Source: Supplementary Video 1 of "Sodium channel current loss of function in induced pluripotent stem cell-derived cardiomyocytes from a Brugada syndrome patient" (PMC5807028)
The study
The authors reprogram skin fibroblasts from a Brugada syndrome patient with a heterozygous SCN5A mutation (Nav1.5 R367H), and from an age- and sex-matched healthy volunteer, into induced pluripotent stem (iPS) cells. They differentiate these towards cardiomyocytes and compare structure and sodium current.

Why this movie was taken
It documents the product of the embryoid-body cardiac differentiation protocol for the healthy control (iPS line 2, without the mutation); a companion movie shows a patient line. Embryoid bodies were kept 4 days in suspension, then on gelatin-coated dishes. The movie shows one representative aggregate in culture, in a single panel of transmitted-light colour video; no fluorescent marker is mentioned for it. The printed label reads "Control derived beating body"; "beating body" is the authors' name for such aggregates. Culture age at filming, frame interval, playback speed and scale are not stated, and the sampled frames show no clock or scale bar.

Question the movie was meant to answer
What does the control-derived aggregate do over time without any stated stimulus, and does any movement involve the aggregate, its surroundings or both?

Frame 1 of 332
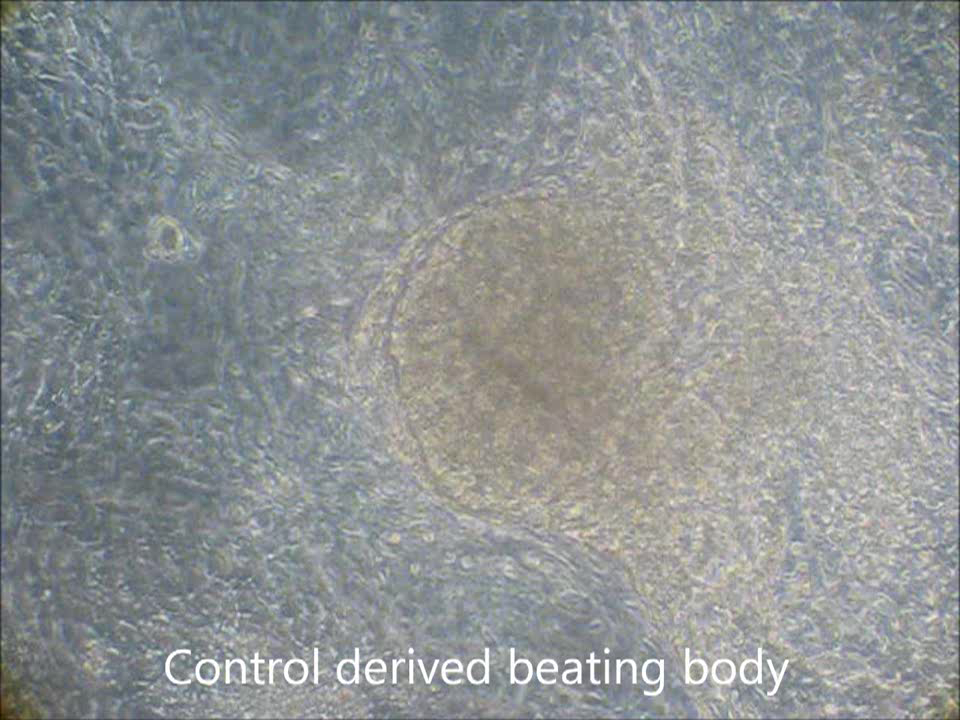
The embryoid body has attached to the gelatin and settled into a dense, multilayered mound within a spread of thinner outgrowth. So many cells are stacked at its centre that little light passes. On one side the mound ends at a smooth, curved margin wrapped by a thin layered rim, probably flattened cells and matrix; on the other it grades into a thick cellular sheet, so the two are probably mechanically continuous. The surrounding elongated cells are likely a mixture, including fibroblast-like cells, since this kind of differentiation rarely yields pure cardiomyocytes. Without a marker, no cell type can be assigned here.

In iPS-derived cardiac tissue generally, immature cardiomyocytes depolarise spontaneously through pacemaker current and calcium cycling. Sodium channels such as Nav1.5 can speed the upstroke, gap junctions pass the excitation between cells, and calcium entry with release from the sarcoplasmic reticulum makes the sarcomeres shorten. This line lacks the R367H mutation, so it provides the healthy reference. The movie tests whether the aggregate contracts unprompted, and whether neighbouring tissue contracts too or is merely pulled.

A single frame cannot show whether the tissue is relaxed or shortened; the position of the margin and nearby cells serves as the reference for later movement.

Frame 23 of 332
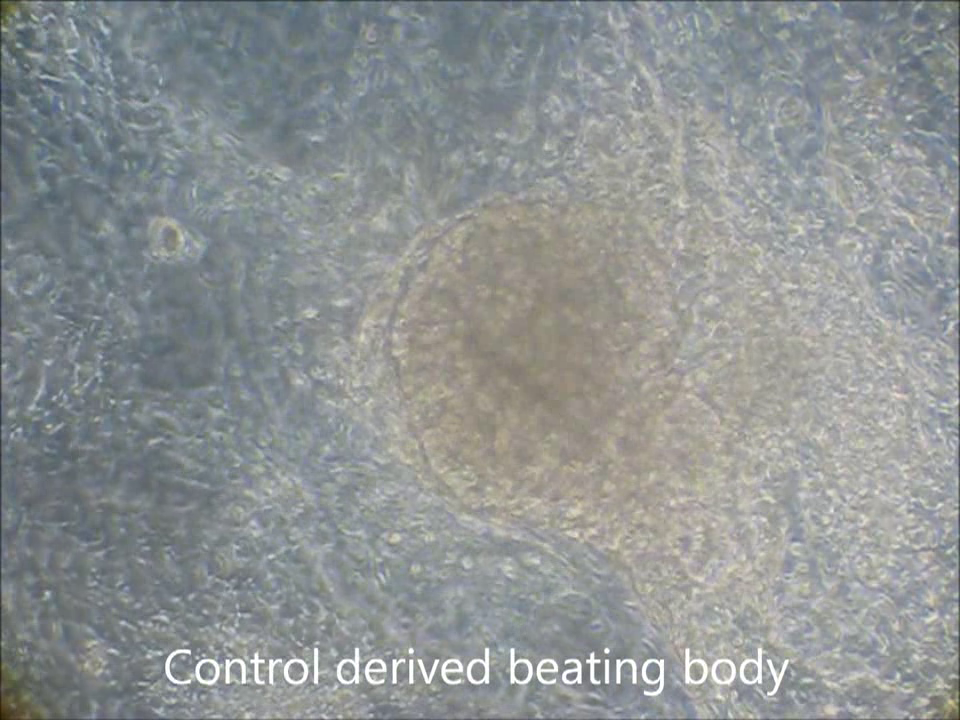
The aggregate has contracted once and largely relaxed, with no stated stimulus. It stayed near its starting shape at first, then abruptly drew its curved margin inward and became denser, before recoiling more gradually. A quick pull and slower release fit a cardiac-type twitch: calcium probably rises quickly to engage myosin, then relaxation waits for calcium to be pumped back into the sarcoplasmic reticulum and out of the cells. The core's darkening probably reflects tissue thickening as it shortens sideways, though defocus may add to it.

The mound and the thick sheet move toward each other, meeting near a notched junction between them, so tension crosses that border. No spreading wave is resolved. The rim travels almost as far as the margin. A distant rounded structure in the outgrowth also moves toward the mound, about half as far as the margin, yet a patch of cells between them hardly moves. Simple traction fading with distance would not give that pattern. The pull may pass around an anchored patch, or the outgrowth may shorten itself.

The margin is now almost back, so the opening frame was near rest. One twitch cannot establish rhythm.

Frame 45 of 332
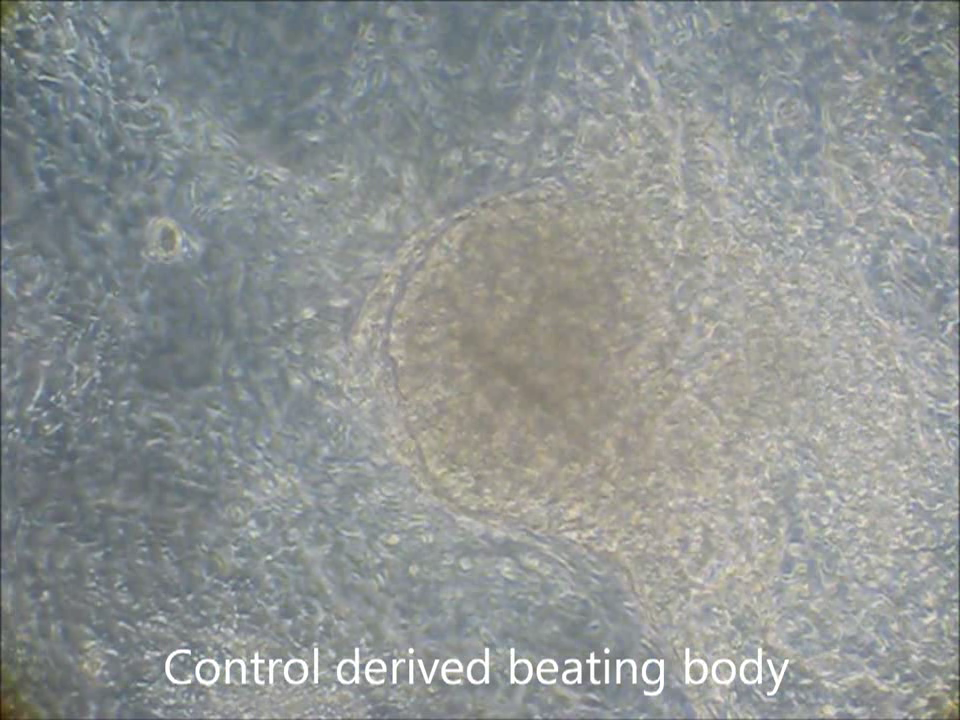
The aggregate is finishing its relaxation and then resting: no second beat interrupts this interval. Its curved margin eases slightly further outward, by roughly a tenth of the distance it moved in the beat, while the far side again blends into the thick sheet as the core becomes less dense. Most of this happens early, with little change later, so the remaining tension was still decaying at the previous frame. Residual calcium removal and cross-bridge detachment probably contribute, along with slow viscoelastic recoil of matrix and stretched neighbouring cells; shape alone cannot separate them.

The distant rounded structure also seems to drift slightly, but the far corner beyond the thick sheet shifts by the same amount in the same direction. That is the whole field moving, so it says nothing about traction. Apart from this drift, the outgrowth is quiet while the mound is quiet.

Pacemaker cells may be slowly depolarising toward threshold during this pause, but that electrical process is invisible here. A second twitch is still needed to establish a beat interval.

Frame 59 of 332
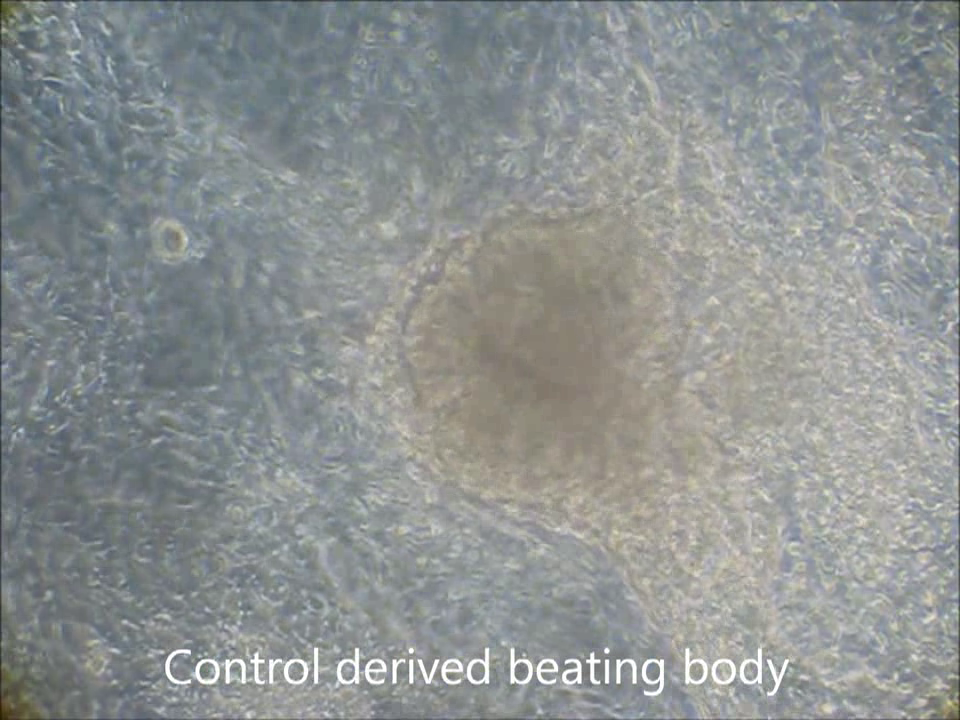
The aggregate is beating again, so its contraction repeats without any stated stimulus. After a short rest the tissue shortens abruptly, about 43 frames after the first beat, then tightens only slightly more and holds. Its curved margin is pulled in and puckers, the core becomes denser, and the side facing the thick sheet regains a distinct edge. Sustained density suggests that calcium is still high enough to keep cross-bridges cycling; recoil has barely begun.

In the first frame of movement the thick sheet has covered about a third of its small excursion while the curved margin has covered less than a sixth. This hints at slightly staggered activation, though the outgrowth beside the margin also starts early, so no direction of spread can be read. Recurrence of the same shape change supports one coupled contractile unit, probably driven by spontaneous depolarisation of its own cells.

The layered rim follows the mound inward, and the distant rounded structure again moves about half as far as the margin while the patch between them hardly shifts. The pattern is therefore reproducible, and passive traction alone does not readily explain it. Two beats show recurrence, but not yet regularity.

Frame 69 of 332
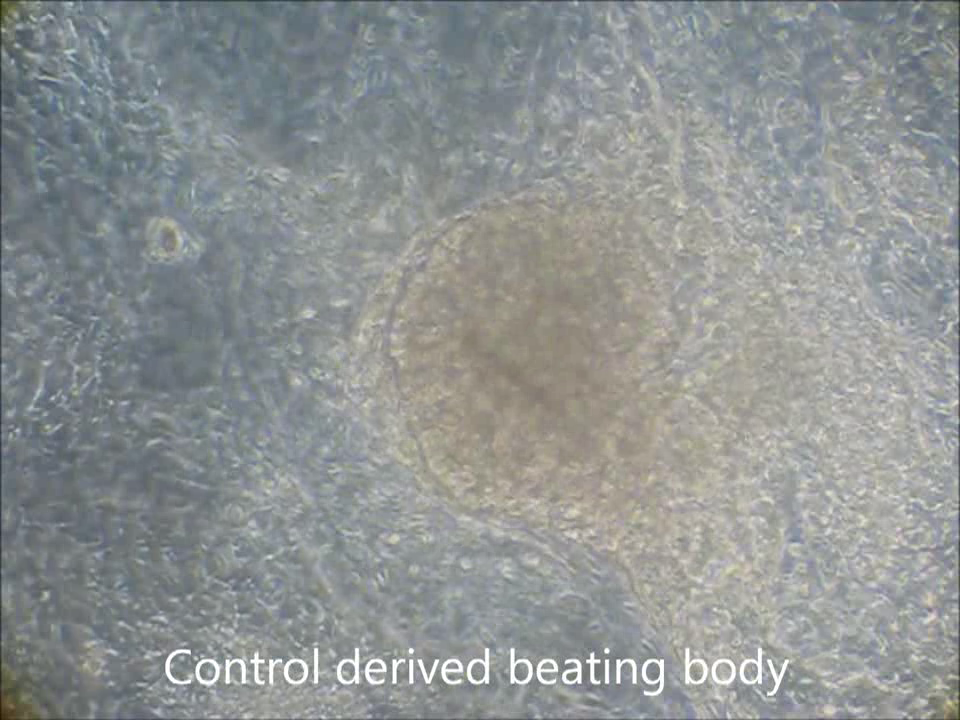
The aggregate is now relaxing from its second beat, so the hold seen earlier was only the short peak of a twitch. Its curved margin moves outward most quickly at the start, then creeps, while its puckers smooth into an even arc. This front-loaded recoil resembles the tail of the first beat, suggesting a reproducible cycle: calcium is probably being pumped back into the sarcoplasmic reticulum and extruded, cross-bridges detach, and stretched matrix and neighbouring cells help pull the mound back out.

The core thins gradually and individual cell texture returns, though an oblique dense band persists, so that band is probably a fold or a thicker region, not a sign of contraction. The far edge softens back into the thick sheet.

The layered rim moves outward with the margin, and the distant rounded structure returns over the same few frames, with the same quick start and slow tail. It shares the mound's time course in both pull and release. Elastic tethering would do this, but so would outgrowth cells contracting in time with the mound.

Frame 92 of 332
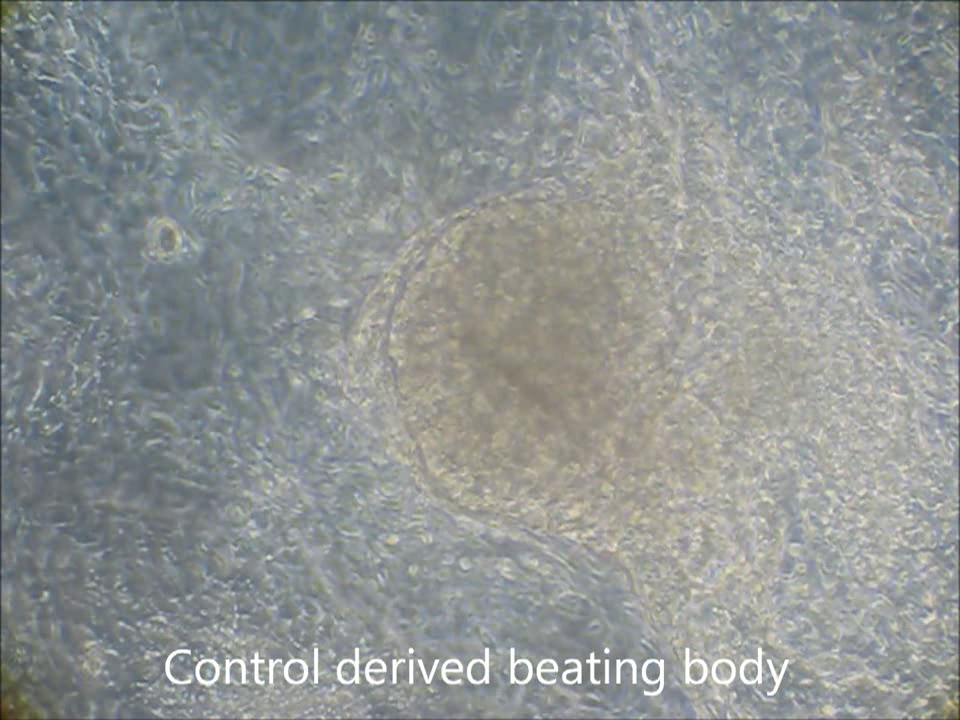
The aggregate finishes its second relaxation and then stays at rest, with no third beat in this interval. The curved margin makes only a small further outward adjustment, the layered rim opens a little beside it, and the core lets through more light, though a drift in camera colour may exaggerate that. The mound has now returned to much the same resting outline after both beats, so each twitch looks reversible. Contracted tissue and its stretched attachments recoil elastically, with no obvious remodelling or detachment.

The quiet phase again outlasts the contraction. By now calcium has probably fallen too low to sustain cross-bridges, while pacemaker currents and calcium cycling may be carrying some cells back toward threshold.

The distant rounded structure and the outgrowth around it stay essentially still while the mound rests, so they have no rhythm of their own. That excludes an independent pacemaker with visible beats there, but not cells that contract only when the mound does. A third beat is needed to compare intervals.

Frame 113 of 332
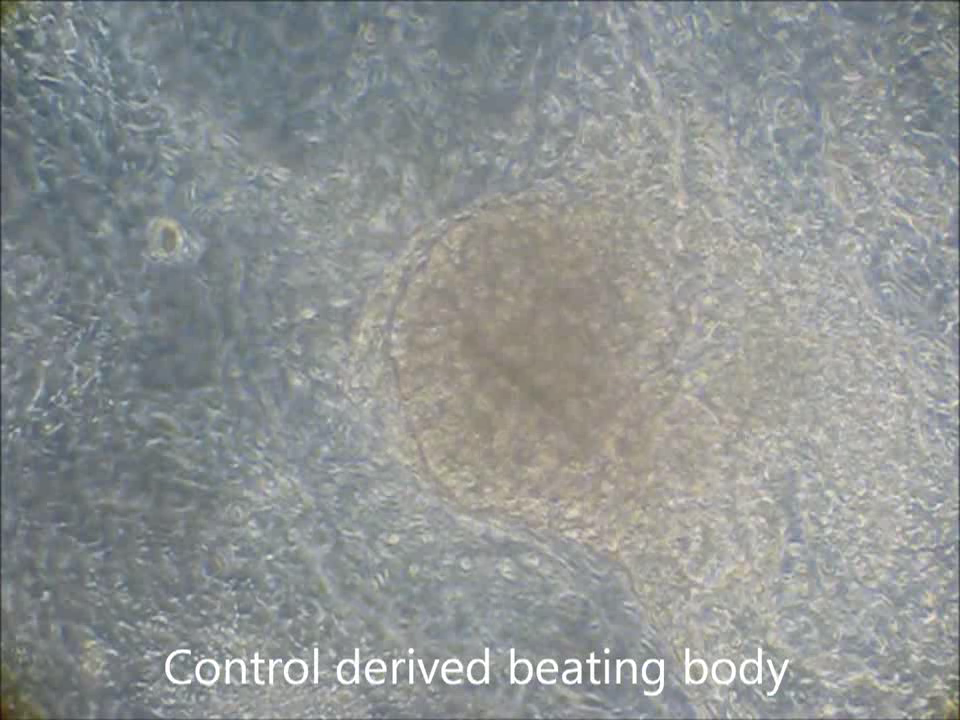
The aggregate fires a third beat, still with no stated stimulus, and has nearly finished relaxing from it. It rests briefly, then shortens abruptly, pulling in its curved margin while the core densens and the far side regains its edge. Recoil starts soon afterwards and slows as the margin nears its resting arc.

The third beat follows the second by 44 frames, and the first interval was about 43, so the rhythm looks regular, although unknown playback speed prevents a rate in real time. Such regularity probably reflects a stable pacemaker within the coupled tissue; it says nothing specific about sodium current.

The margin stays scalloped into early relaxation, then smooths. The rim is probably a compliant layer that buckles when the tissue beneath it shortens, rather than a driver of the beat. The oblique band is masked but still traceable in the dense core at peak and clears as the tissue spreads, supporting a fold or thicker region. The distant rounded structure again travels about half as far as the margin and back, while the nearer patch of outgrowth hardly moves.

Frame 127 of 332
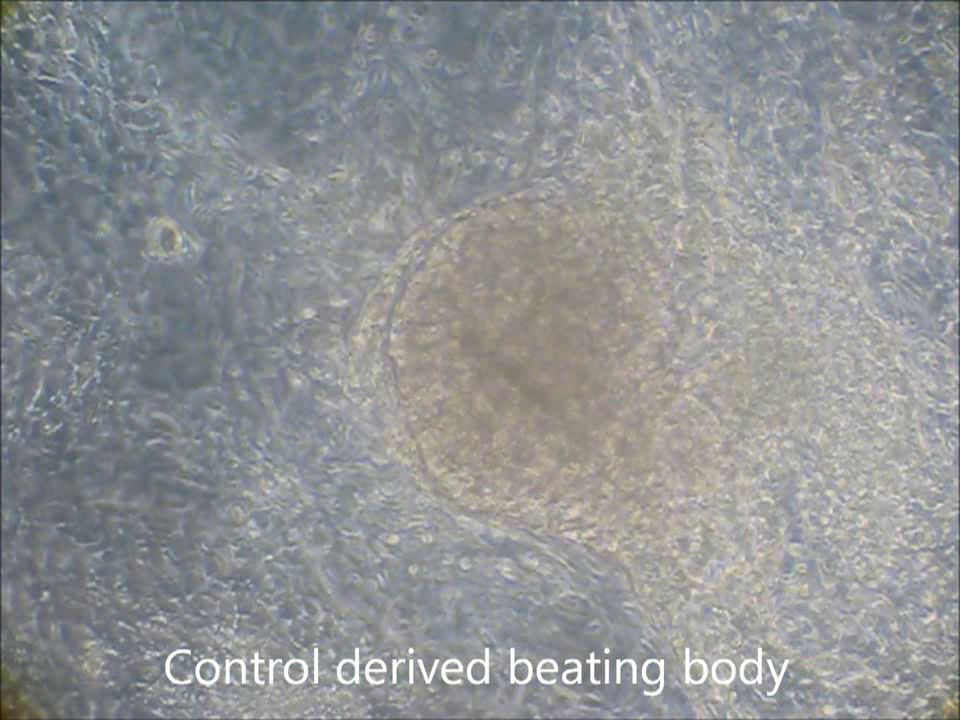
The aggregate completes its third relaxation and settles into rest, with no fourth beat here. Little tension seems to remain: its curved margin creeps outward only slightly, while the layered rim opens a little beside it and the far side blends back into the thick sheet. Each of the three beats has now ended in this slow tail, so the tissue probably clears its calcium and recoils in much the same way each time.

The core lets more light through as the mound spreads and flattens, though the camera's colour drift contributes. The oblique band does not fade with it; its contrast recovers slightly as the surrounding tissue thins. That fits a persistent thick strip or fold that the contracted core merely hides.

The distant rounded structure and its neighbouring cells stay essentially in place while the mound rests, again giving no sign of a rhythm of their own. Any pacemaker depolarisation towards the next beat cannot be seen here.

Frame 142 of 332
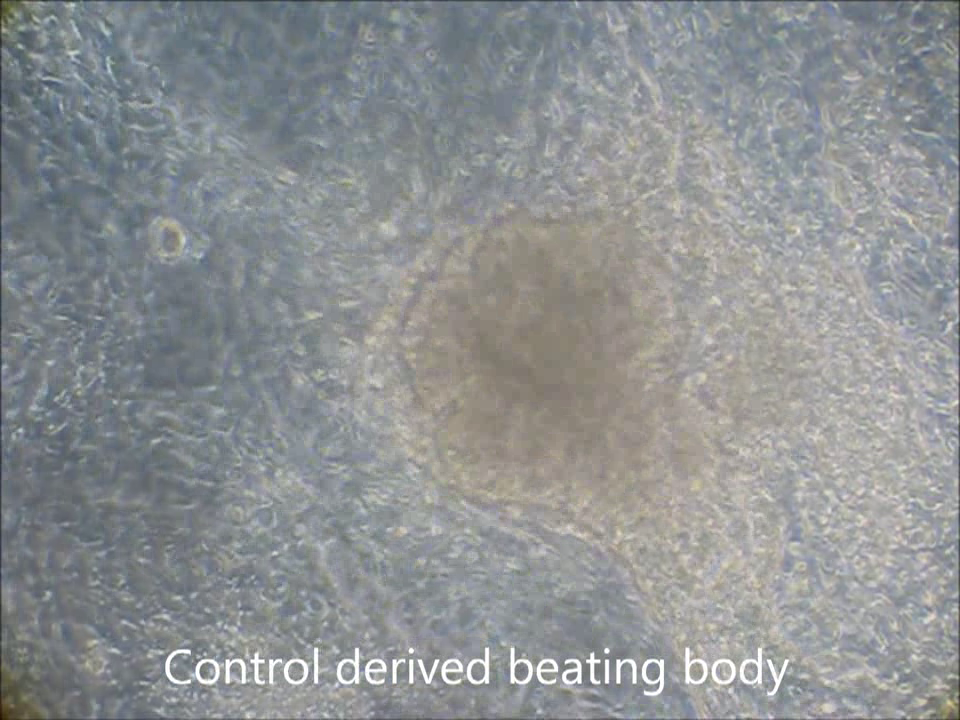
The aggregate fires a fourth beat after holding nearly still for most of this interval. Between one sampled view and the next, its core becomes dense, its edge facing the thick sheet reappears and its curved margin moves inward. Contraction is still very recent and no recoil has begun, so this fits the fast phase of the twitch, when calcium released after an action potential probably recruits cross-bridges across the tissue almost together.

The beat comes 44 frames after the third, the same spacing as before, which strengthens the case for one steady, dominant pacemaker in the coupled tissue.

A paler zone stands between the dense core and the margin, but core and margin travel toward the sheet together and do not separate. The zone is therefore probably thinner tissue that is carried along, and it only looks distinct because the core thickens more. The distant rounded structure is already well into its own shift toward the mound, in step with the margin, so any mechanical or electrical link to it acts within a frame or so.

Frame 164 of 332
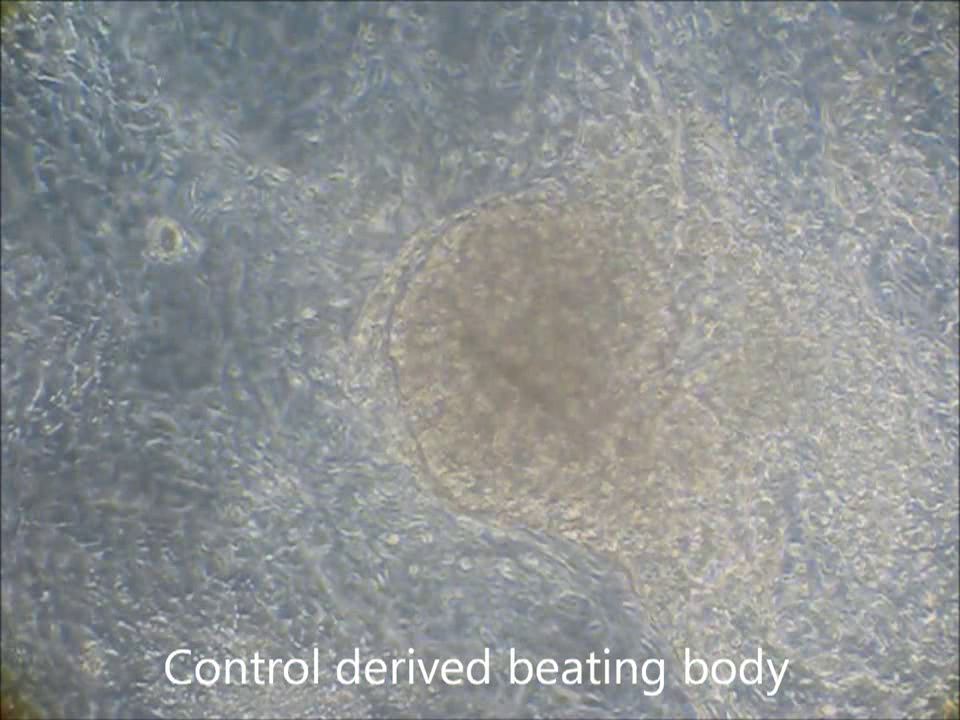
The aggregate holds its fourth contraction briefly, then relaxes almost fully, with no fifth beat yet. The core stays dense and the curved margin drawn in for roughly the first third of the interval. The margin then springs outward and slows to a creep, as in earlier beats. The hold probably reflects calcium staying high through a prolonged action potential, as is typical of cardiac cells. The fast recoil would then begin when calcium is pumped back into the sarcoplasmic reticulum and extruded faster than it enters, so cross-bridges detach.

The paler zone between core and margin persists at peak with sharper detail, so it is not just motion blur. Its width barely changes during the twitch, so this tissue is carried, not stretched. The marked stretch lies outside the mound, where the rim travels with the margin but the outgrowth just beyond it stays almost in place. The oblique band clears as the core thins.

The rim unfolds into a smooth arc, and the distant rounded structure travels back outward with the same time course as the mound's release.

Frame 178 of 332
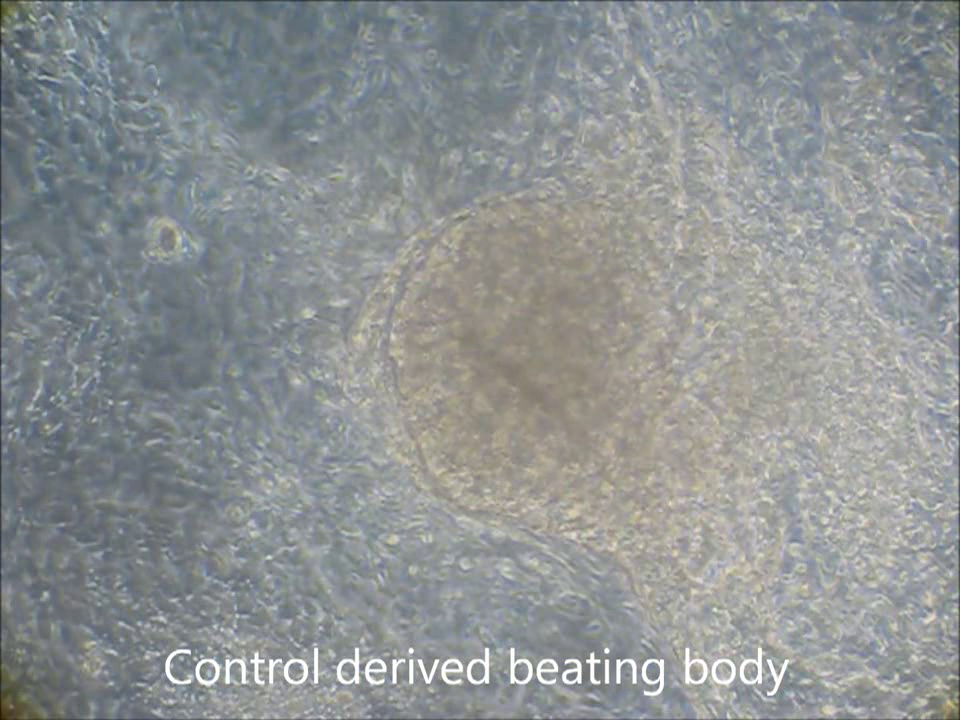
The aggregate finishes its fourth relaxation and rests, with no fifth beat in this interval. Its curved margin eases outward only slightly, and the core becomes a little paler and more textured, partly because the camera's colour drifts. The last tension is probably fading as remaining cross-bridges detach and the stretched matrix recoils. The resting outline matches that after earlier beats, so contraction still looks fully reversible.

The oblique band stays just as distinct through this rest, which favours a permanently thicker strip of tissue or a standing fold.

The outgrowth on the rounded structure's side of the mound keeps its cell pattern, with no local shortening while the mound is quiet. At the 44-frame spacing, the next beat should come in about seven frames, so pacemaker cells are probably nearing threshold, although nothing visible here reports their voltage.

